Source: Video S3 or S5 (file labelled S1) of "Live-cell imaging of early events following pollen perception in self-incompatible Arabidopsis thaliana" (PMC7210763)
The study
The authors made Arabidopsis lines with a self-incompatibility receptor in the stigma or its ligand in the pollen, and film compatible and incompatible pollen on living, cut pistils by confocal microscopy.

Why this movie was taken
To follow actin in a stigmatic papilla cell in contact with compatible pollen. The stigma (Col-0/SRK14+Act:Venus) expresses LifeAct-Venus, which labels actin filaments (green). The compatible pollen (C24/TURQ) contains the fluorescent protein TURQUOISE (blue). Single panel; each frame is a Z-projection of a confocal stack, one per minute. The printed clock gives time after pollen deposition, from 13 to 34 min. Scale bar 10 µm. Unsure: whether humidity was standard (45%, stigma also given incompatible pollen; S2, S3) or high (100%, compatible pollen only; S5).

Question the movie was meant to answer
Does the actin of the papilla cell change while compatible pollen is on it and, if so, where and when?

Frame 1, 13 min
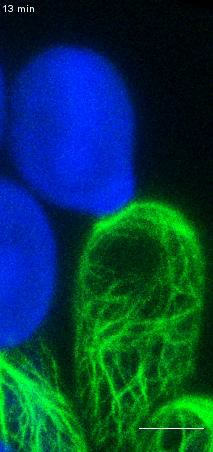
The stigma papilla is a single elongated epidermal cell that decides whether a pollen grain is allowed to germinate. Arabidopsis pollen lands dry. From other work, a compatible grain adheres, draws water from the papilla, polarises, and pushes a tube into the papilla wall, while the papilla directs secretion toward the contact. Actin cables carry vesicles and organelles through the thin cytoplasm around the large vacuole, so actin remodelling at the contact could support this delivery. SRK14 in this stigma should stay inactive, because the pollen lacks its matching ligand. The experiment asks whether LifeAct-Venus-labelled filaments reorganise under the grain, and when.

At 13 min the TURQUOISE-filled grain touches the shoulder of the papilla tip through a tapered end. It is about 19 by 25 µm and rounded, so hydration is probably well advanced, but whether the taper is an emerging tube or just the grain's shape is unclear. The papilla holds a branching cable network along its shank, a filament-poor area below the tip, probably vacuole, and a dense cortical layer over the dome. That layer is bright at the contact but equally so on the far shoulder, and a neighbouring papilla has a similar cap, so I cannot yet call it a pollen response.

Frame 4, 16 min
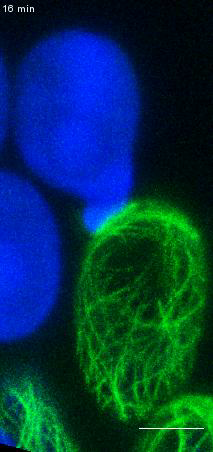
The compatible grain is germinating, which settles my earlier doubt: the taper at 13 min was most likely the start of a pollen tube. From 14 min on, TURQUOISE-filled cytoplasm extends steadily from it as a stubby tube that bends along the papilla's shoulder, its tip having advanced roughly 3 µm since 13 min. Turgor and secretion of new wall and membrane at the tip probably drive this. The grain body also moves slightly away from the papilla, perhaps pushed by the tube, though drift is possible. Whether the tip has entered the papilla wall or lies on it is not resolved.

The papilla's cables rearrange from minute to minute, as expected of a dynamic network, and a bright junction forms in the shank, away from the tube. LifeAct-Venus still lines the whole dome, with no clear focus under the tube. The papilla's lower end seems to retreat, probably because it is leaving the imaged depth.

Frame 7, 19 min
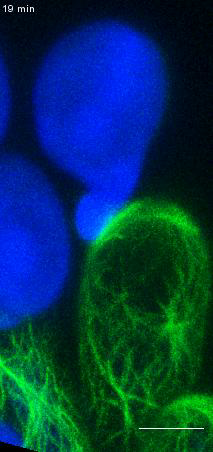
The germinating grain's tube now swells more than it lengthens. Its TURQUOISE-filled tip advances only 1 to 2 µm along the papilla's shoulder, less than over the previous three minutes, and becomes a rounded bulb marked off by a notch. It may be meeting resistance from the papilla wall, with turgor widening the soft tip, but penetration is not visible. The grain body barely moves at first, then swings over the contact, mostly between 18 and 19 min. The adjacent grain and papilla shift less, so drift explains only part of this; the growing, bent tube probably levers the grain around.

LifeAct-Venus holds a straight, bright bar beneath the tube while the far shoulder fades slightly, but the bar runs into the dome's own cap and is only about a tenth brighter than the far shoulder. It may be an early contact plate: in a companion recording of compatible pollen, where the contact lies away from the dome, such a bar appears just as the tube emerges. Here the cap hides any clear focus. The bright actin junction persists in the shank while finer filaments thin out nearby. That thinning is hard to interpret, because the papilla's lower end and a neighbouring papilla reappear abruptly at 18 min, suggesting the sampled depth changed and supporting my earlier explanation of the retreat.

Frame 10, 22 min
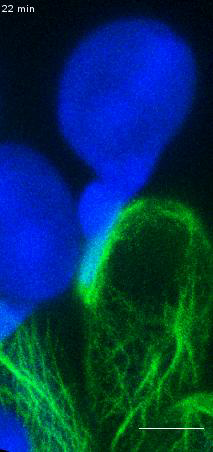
The compatible pollen tube has broken out of its stall and, probably having breached the papilla's cuticle, now grows within its wall. From the rounded bulb, a narrower TURQUOISE-filled extension runs closely along the papilla's flank, gaining roughly 7 µm, slowly at first and faster after 20 min. That supports the earlier idea that the bulb formed against resistance; penetration itself remains an inference, since a projection cannot fully resolve the layers.

The papilla now shows a clear contact-specific actin response. From 20 min LifeAct-Venus concentrates on the papilla side of the tube, in flank cortex that was dim at 19 min, and the band's leading end runs about 2 to 3 µm ahead of the visible tip. The rest of the dome and the far shoulder dim, but neighbouring papillae lose about a fifth of their signal too, so bleaching probably explains much of that; the rise beside the tube happens despite it. The papilla is probably assembling or recruiting filaments locally, perhaps to guide secretion or reinforce the deformed cortex, though compression of cytoplasm by the tube could also concentrate signal. Cables in the shank keep rearranging and the bright junction persists, without visibly converging on the tube.

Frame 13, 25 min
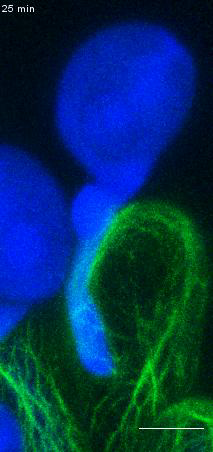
The compatible pollen tube is now growing quickly, adding about 14 µm in three minutes (4 to 5.5 µm per minute), twice the previous interval's gain. Beyond a neck of about 3.5 µm its new part widens to about 5 µm. It curves around the papilla's flank toward its base, and the papilla's LifeAct-Venus-marked edge bows inward beside it. This fits a tube growing between the wall layers and pressing on the protoplast, as electron microscopy shows in Arabidopsis papillae (PMC7462616), although here it could also be crossing the papilla surface at another depth.

The papilla's dense actin layer does not keep pace. LifeAct-Venus forms a collar around and just ahead of the tip at 23 min, only a thin rim by 24 min, and at 25 min little beyond a small spot beside the tip; the brightest layer stays along the neck, by then some 10 µm behind. A weaker veil with a few fine strands overlies the newer tube at 25 min, a first hint that papilla cytoplasm lies over or under it. Actin may be linked to penetration, or assemble more slowly than the tube grows. The contact shoulder remains about a third brighter than the far shoulder, so the contact-side bias persists. Shank cables regroup into a long bundle, and the fine mesh beside the tube thins, though changing depth may contribute.

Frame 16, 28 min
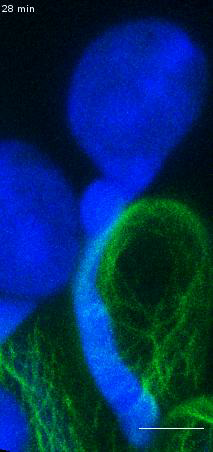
The compatible pollen tube continues its fast growth, gaining about 12 µm at roughly 3 to 5 µm per minute with no new stall. Its TURQUOISE-filled tip now angles across the papilla's shank, beside a protoplast outline that narrows toward it. This fits a tube curving within the wall and indenting the cell, although depth remains unresolved.

The papilla's actin is again bright beside the tip, but partly because the tip has reached cables already present. The long shank bundle lies ahead of the tube at 25 min, loses its lower end by 26 min, and meets the tip's flank at 27 min. By 28 min it has loosened into a mesh with a bright patch there, still joined to the vacuole's base by a branched cable. The papilla may be reorganising filaments locally, but displacement by the tube or overlap in projection could look the same.

Behind the tip, fine LifeAct-Venus strands cross the established tube at 26 and 27 min, and one continues into cables in the shank. Because only the stigma carries this marker, papilla cytoplasm probably lies over or under the tube there. Along the oldest part the LifeAct-Venus layer is now broader, and the contact shoulder is about half again as bright as the dimming far shoulder, so the contact-side bias is maintained.

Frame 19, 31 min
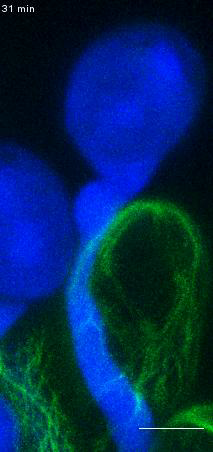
The compatible pollen tube has grown beyond the imaged part of the papilla. Its TURQUOISE-filled tip reaches the field edge at about 29 min, so its speed and any actin around it can no longer be followed.

Papilla actin along the established tube keeps changing. The fine strands seen crossing it at 26 and 27 min give way to fewer, more distinct ones: a bright strand at 29 min, others lower down by 30 min and a forked one by 31 min. That again suggests a thin sheet of papilla cytoplasm over or under the tube, as expected if it grows within the wall and presses into the protoplast, though a projection could also superimpose strands from another depth. The bright patch beside the tube stays within about 2 µm of its place as the tip moves on, so it marks a contact site rather than a tip-following focus. The cable that joined it to the vacuole's base at 28 min breaks up into a diffuse mesh.

Around the dome, the broad contact-side layer thins while the apex and far shoulder sharpen, weakening the contact-side bias. The other shank cables become finer and more diffuse, although changing depth could contribute.

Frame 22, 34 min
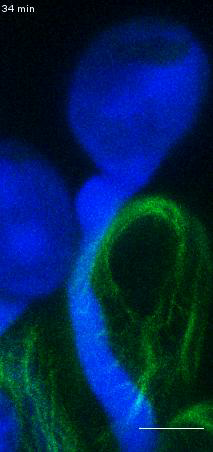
The papilla is consolidating its actin into fewer, thicker cables, one of which again runs to the established tube. The diffuse LifeAct-Venus mesh below the vacuole gathers from 32 min into a cable, which by 34 min is a continuous path from the vacuole's base to the bright patch at the tube's flank, restoring a link seen at 27 and 28 min. That patch has roughly held its place since then, so it could be an anchoring or delivery site, though a cable merely pressed by the tube would look similar.

The strands crossing the tube are short-lived: the forked one is gone by 32 min, another shows at 33 min, and mostly short stubs remain at 34 min. Papilla cytoplasm there is probably thin and mobile.

On the far shoulder, a bright cable separates inward from the dimmer cell edge, probably skirting the vacuole. With it the far shoulder is as bright as the contact shoulder at 32 and 33 min, so the contact-side bias has essentially gone; the apex is now the brightest part of the dome.

In the grain, a TURQUOISE-poor zone is evident opposite the tube from 32 min and enlarges by 34 min, probably an expanding vacuole as cytoplasm moves into the tube.

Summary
The papilla is a single stigma cell that lets compatible pollen germinate and grow through its wall; its actin cables probably carry secretory cargo around the large vacuole. At 13 min the TURQUOISE-filled grain touches the papilla's shoulder with a taper that, from 14 min, proves to be an emerging tube. The tube slows and swells into a bulb by 19 min, then extends a narrower tip by 22 min, probably after breaching the cuticle. Beyond a neck of about 3.5 µm it widens to 5 µm and grows at 3 to 5 µm per minute around the flank, which bows inward, leaving the field at about 29 min.

LifeAct-Venus covers the whole dome at first, with a straight bar under the pollen. From 20 min it concentrates beside the tube, 2 to 3 µm ahead of the tip, forms a collar at 23 min, and mostly leaves the tip by 25 min, staying along the neck. The contact shoulder stays brighter than the far shoulder from 20 to about 31 min. Fine strands cross the tube from about 25 min. A bright patch holds beside the tube from 27 to 28 min; its cable to the vacuole's base loosens at 29 to 30 min and re-forms by 34 min.

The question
The movie answers partly. Papilla actin does change while the compatible tube grows. The clearest contact-specific change is at 20 to 23 min, when LifeAct-Venus concentrates along the tube and around its tip, during probable penetration rather than first contact. From 13 to 19 min the bar under the pollen merges with the dome's cap, so an earlier focus cannot be shown here; in a companion recording of compatible pollen, a similar bar appears as the tube emerges, away from the dome, and strands later cross the tube. In another, a germinated incompatible tube touches a papilla for minutes without a comparable bar. Causation remains open: pressure from the tube or a recognition signal could both focus actin (PMC7210762). Cables rearrange throughout, sampled depth shifts, compression could concentrate signal, and neighbouring papillae lose more than half their signal, so general dimming is not a response. The recording opens at germination, which suggests the high-humidity condition, but does not prove it.

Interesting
The tube stalls, bulges and then accelerates (16 to 25 min), and the brightest papilla actin stays along its narrow neck. This could mark a mechanical or enzymatic barrier at the cuticle or wall. The sequence is clear; the cause is moderately likely. Test it with labelled papilla wall and membrane, and with cuticle- or wall-altered stigmas.

The actin patch stays at one place on the tube's flank after the tip passes, and a cable to it loosens and re-forms (28 to 34 min). It could be a delivery or anchoring site. Confidence is low, because a pressed or overlapping cable would look similar. Test it with full z-stacks, labelled secretory vesicles and actin inhibitors.

The fine mesh below the dome largely clears, leaving a sharply bounded vacuole ringed by fewer, thicker cables (13 versus 34 min). The papilla may be bundling actin or redistributing cytoplasm as the tube indents it. Confidence is low, since signal there falls about in step with the neighbours, as bleaching would do; only the coarser pattern hints at bundling. Test it with a tonoplast marker and unpollinated papillae imaged identically.

